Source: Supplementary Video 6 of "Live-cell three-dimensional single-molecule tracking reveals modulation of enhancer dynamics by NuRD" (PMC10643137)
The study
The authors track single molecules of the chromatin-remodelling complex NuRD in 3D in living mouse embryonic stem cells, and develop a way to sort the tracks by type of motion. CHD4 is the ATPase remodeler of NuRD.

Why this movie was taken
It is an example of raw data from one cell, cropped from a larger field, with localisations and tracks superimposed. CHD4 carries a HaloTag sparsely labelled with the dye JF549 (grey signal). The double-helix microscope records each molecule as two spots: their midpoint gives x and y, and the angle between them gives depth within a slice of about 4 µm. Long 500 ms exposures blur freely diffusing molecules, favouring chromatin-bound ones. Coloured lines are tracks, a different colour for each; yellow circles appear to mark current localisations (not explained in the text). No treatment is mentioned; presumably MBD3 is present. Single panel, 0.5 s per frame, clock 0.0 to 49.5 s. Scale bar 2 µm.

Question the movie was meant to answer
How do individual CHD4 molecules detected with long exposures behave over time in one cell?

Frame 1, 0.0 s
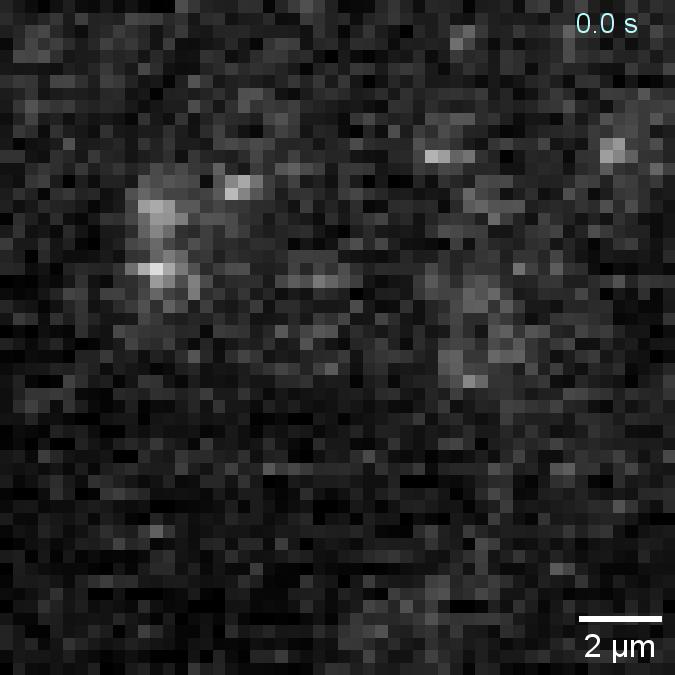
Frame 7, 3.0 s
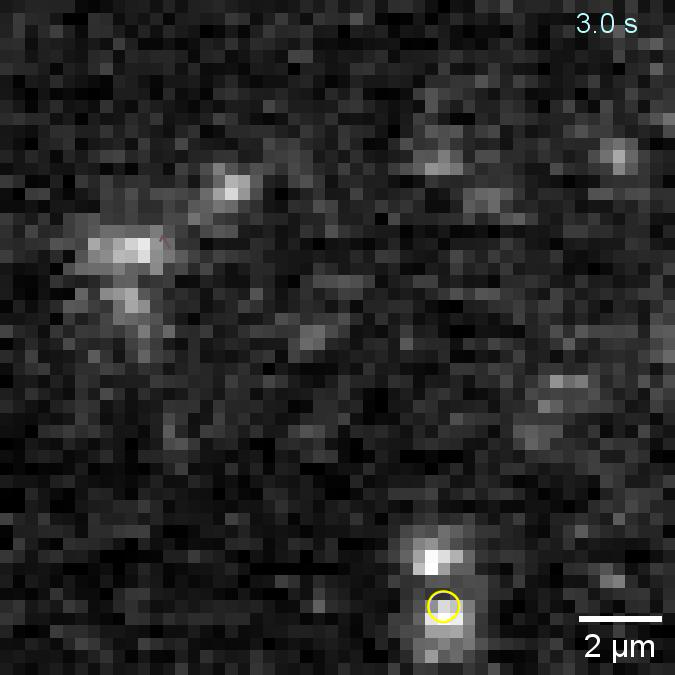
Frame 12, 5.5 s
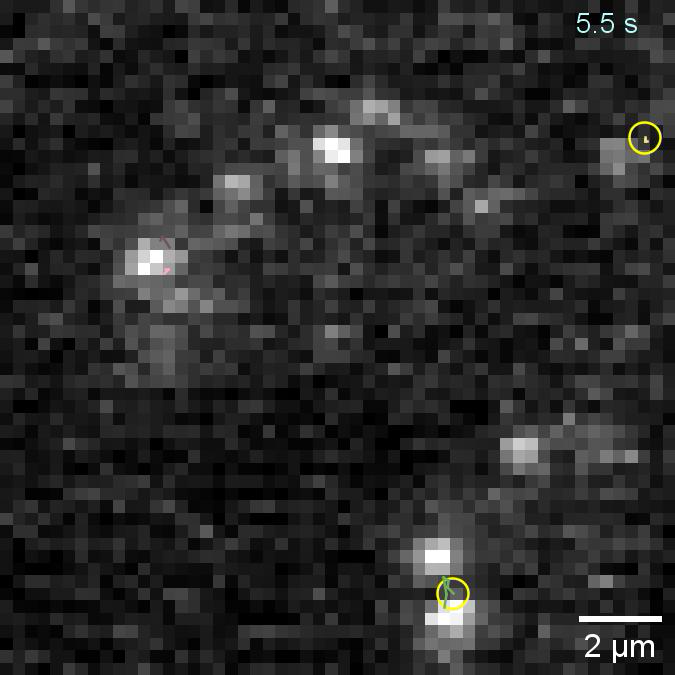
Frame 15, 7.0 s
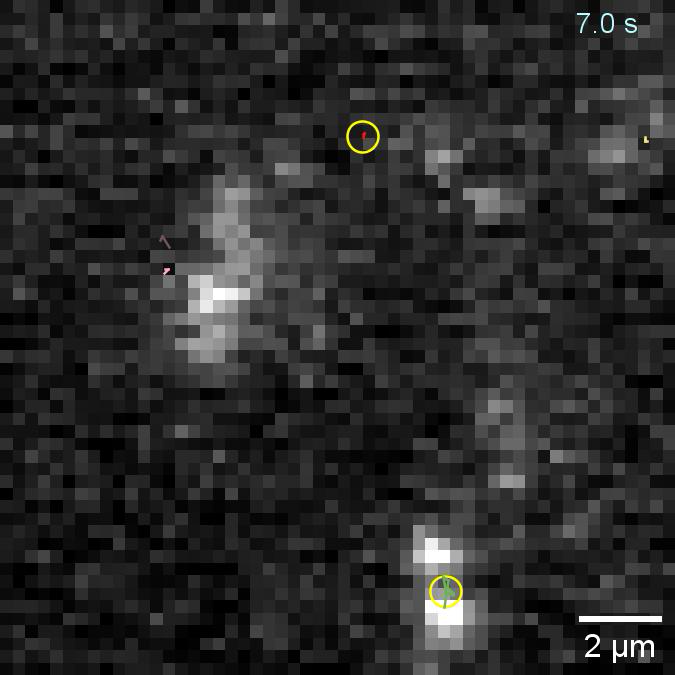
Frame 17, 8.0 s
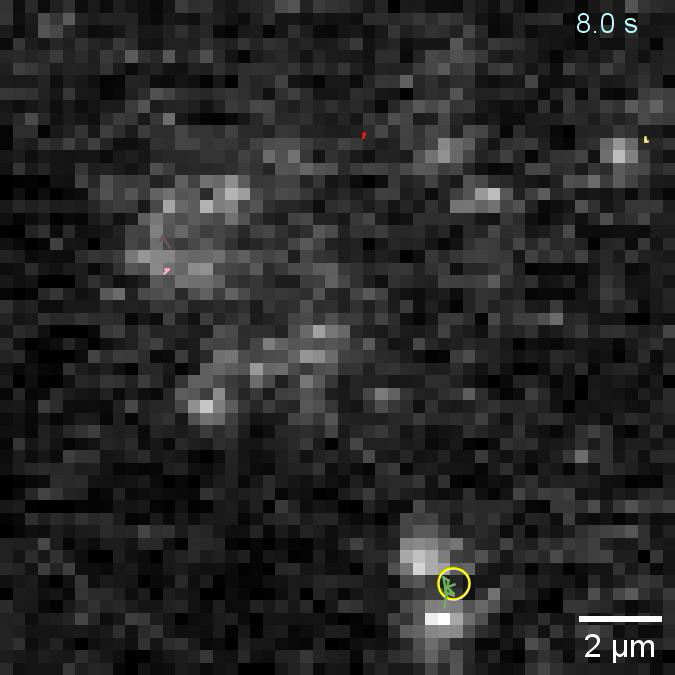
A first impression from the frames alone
A few CHD4 molecules are held for about 20 to 44 s, far longer than their tracks show. Seen: the right-edge pair lasts from 0 to 20.5 s, the never-marked dim pair to about 33 s, the uppermost pair to 44 s, and the stable pair from 10.5 to 47.5 s. Most jiggle by only 0.2 to 0.4 µm. In each, both spots are lost together within one or two exposures, as a single emitter would be. Other molecules last about 1 to 8 s. Inference: there may be a long-lived class of chromatin-held CHD4 that track lengths cut short through missed detections. Three of the four were already present at the start, and sampling at one instant favours long stays.

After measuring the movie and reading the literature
Some bound CHD4 molecules outlast their tracks
In one recording, six single CHD4 molecules in two of three cells stayed lit at a fixed nuclear spot for at least 20 seconds; no single drawn track spanned any of these stays, and for three of the six, all in one cell, tracks covered less than half of the time the molecule was visible.

What cannot be tested comes first: no HaloTag-alone, histone or dye-only movie at 500 ms is supplied, and every 500 ms movie opened is cropped from one recording. Chromatin holding and any second kinetic class are therefore inference.

CHD4 carries one dye, and half-second exposures blur whatever moves freely. The first reader saw four pairs of spots that stayed unusually long. In 4 of 4 the traces are unbroken and both spots vanish together within one or two exposures, at 20.5, 33, 47.5 and 44 s. A single emitter behaves this way. The crop was found inside the whole-field recording. There, at 3.5 s sampling, the dim site was already lit in 27 of 27 samples, the upper in 19 of 19 and the edge in 22 of 24, at constant position and angle. The stays may thus reach about 94, 66 and 74-81 s, less firmly than the in-clip times.

Across three cells, 6 molecules last at least 20 s: four in cell 1, two in cell 2, none in cell 3. None is spanned by a single track run. Coverage is below half in three of the six (16/89, 11/42, 0/67), all in cell 1; the other three are well followed (71/75, 62/70, 33/43). Of ten clear pairs lasting about 8 s or more, five are under half and four are at 77-95%. So tracks miss some long stays badly, not all. Brightness explains this only loosely.

In the whole field, 890 in-cell lobe stays reach 17.5 s, against 6 after shuffling, with a tail of 18.5 s. Most spots, however, appear in only one sample. Two exponentials fit better than one, but mobile molecules and broken links can produce the fast part, so a separate long-lived class is not established.

The biology is already published: NuRD binds for a minute or more, the MBD3 time-lapse supports it, reviewers saw FDAP near 51 s, and Fig. 3a shows a CHD4 track of about 30 s. The authors ascribe short trajectories to photobleaching. What remains new is narrow: in this recording some tracks, averaging 8 frames, end while the light plainly continues. Bleaching plus release cost about 0.03-0.04 per exposure among stays seen at least twice. Whether the larger MBD3 loss term shares this cause is untested; slow release would stand. Yeast remodelers, H2B-corrected, stay 4-7 s. The deciding test is to re-link the raw data by position, with a HaloTag-H2B control at the same exposure.

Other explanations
1. Replacement by successive molecules. Within the clip: no gap in 4 of 4 traces; about 5% (upper somewhat higher, since neighbours overlap). Before the clip: position and angle are constant, but 3 s between samples is unseen and edge has two low samples; about 20%.
2. Stuck or free dye. For a population, few long stays lie outside cells (partly circular mask). For an individual molecule it is not excluded: dim and edge have nearly flat MSD and dim does not co-move with its neighbours. About 10%.
3. One bound population with bleaching and dropout, no second class. Not excluded; about 75% for the kinetics.
4. Length-biased sampling. True for the clip (3 of 4 present at the start); it inflates how common long stays look, not whether they exist.
5. Isolated detections hidden because only tracks are drawn. Real: 24 of 25 circle runs are >=3 frames, so the shortfall is in tracks, not necessarily in raw detection.
6. Focus or stage jump making edge and dim appear in the same step. No shift or correlation dip; a depth change is not measured. About 10%.
7. Fixed background or hot pixels. Rejected: two lobes, abrupt on and off.

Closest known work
- PMC10643137 (source, opened): nearest. Same long binding, already published, and a roughly 30 s CHD4 track in Fig. 3a. Left as new: a molecule-by-molecule count of tracks against visible light, and the suggestion that dropout, not only bleaching, shortens some tracks.
- PMC8352589 (opened): yeast RSC, SWI/SNF, CHD1, ISW1, ISW2 and INO80, 250 ms exposures, H2B-corrected stable residence 4-7 s. Same kind of assay; no CHD4; shorter stays.
- PMC10873192 (opened): correction of affiliations and dates only.
- PMC3861115 (opened, no FRAP match): not informative.
- PMC8096815 (TrackIt), PMC7000831 (GRID), PMC6023872 (FRET photostability): abstracts only, background on tracking settings, survival fits and dye lifetime.

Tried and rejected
- My first coverage value for one cell 3 molecule (7/32) was centred on a lobe instead of the pair midpoint; redone with the partner lobe it is 18/32, so it no longer supports low coverage.
- Five single-lobe stays of >=8 s in cells 1 and 2 without a clear partner were dropped from the count: three in a check output from crowded cell 1 or dim cell 2 regions, and the rest as duplicates or low amplitude.
- Frame shuffling in cell 1 gave 7 stays of >=16 frames against 9 real: no discrimination, since spots fixed for most of the clip survive. Only the whole-field shuffle is a valid null.
- Co-movement as a chromatin test: stable with upper 0.15 and 0.40, others near 0; inconclusive.
- Synchronous starts or ends: mildly overdispersed (variance/mean 1.2 and 1.5); excluding busy frames leaves tau 18.1 s.
- Brightness as the sole cause of coverage: not monotonic in the four molecules.
- Not opened: 20 ms and enhancer movies (different exposure or label). Not testable: HaloTag-alone or H2B control at 500 ms.

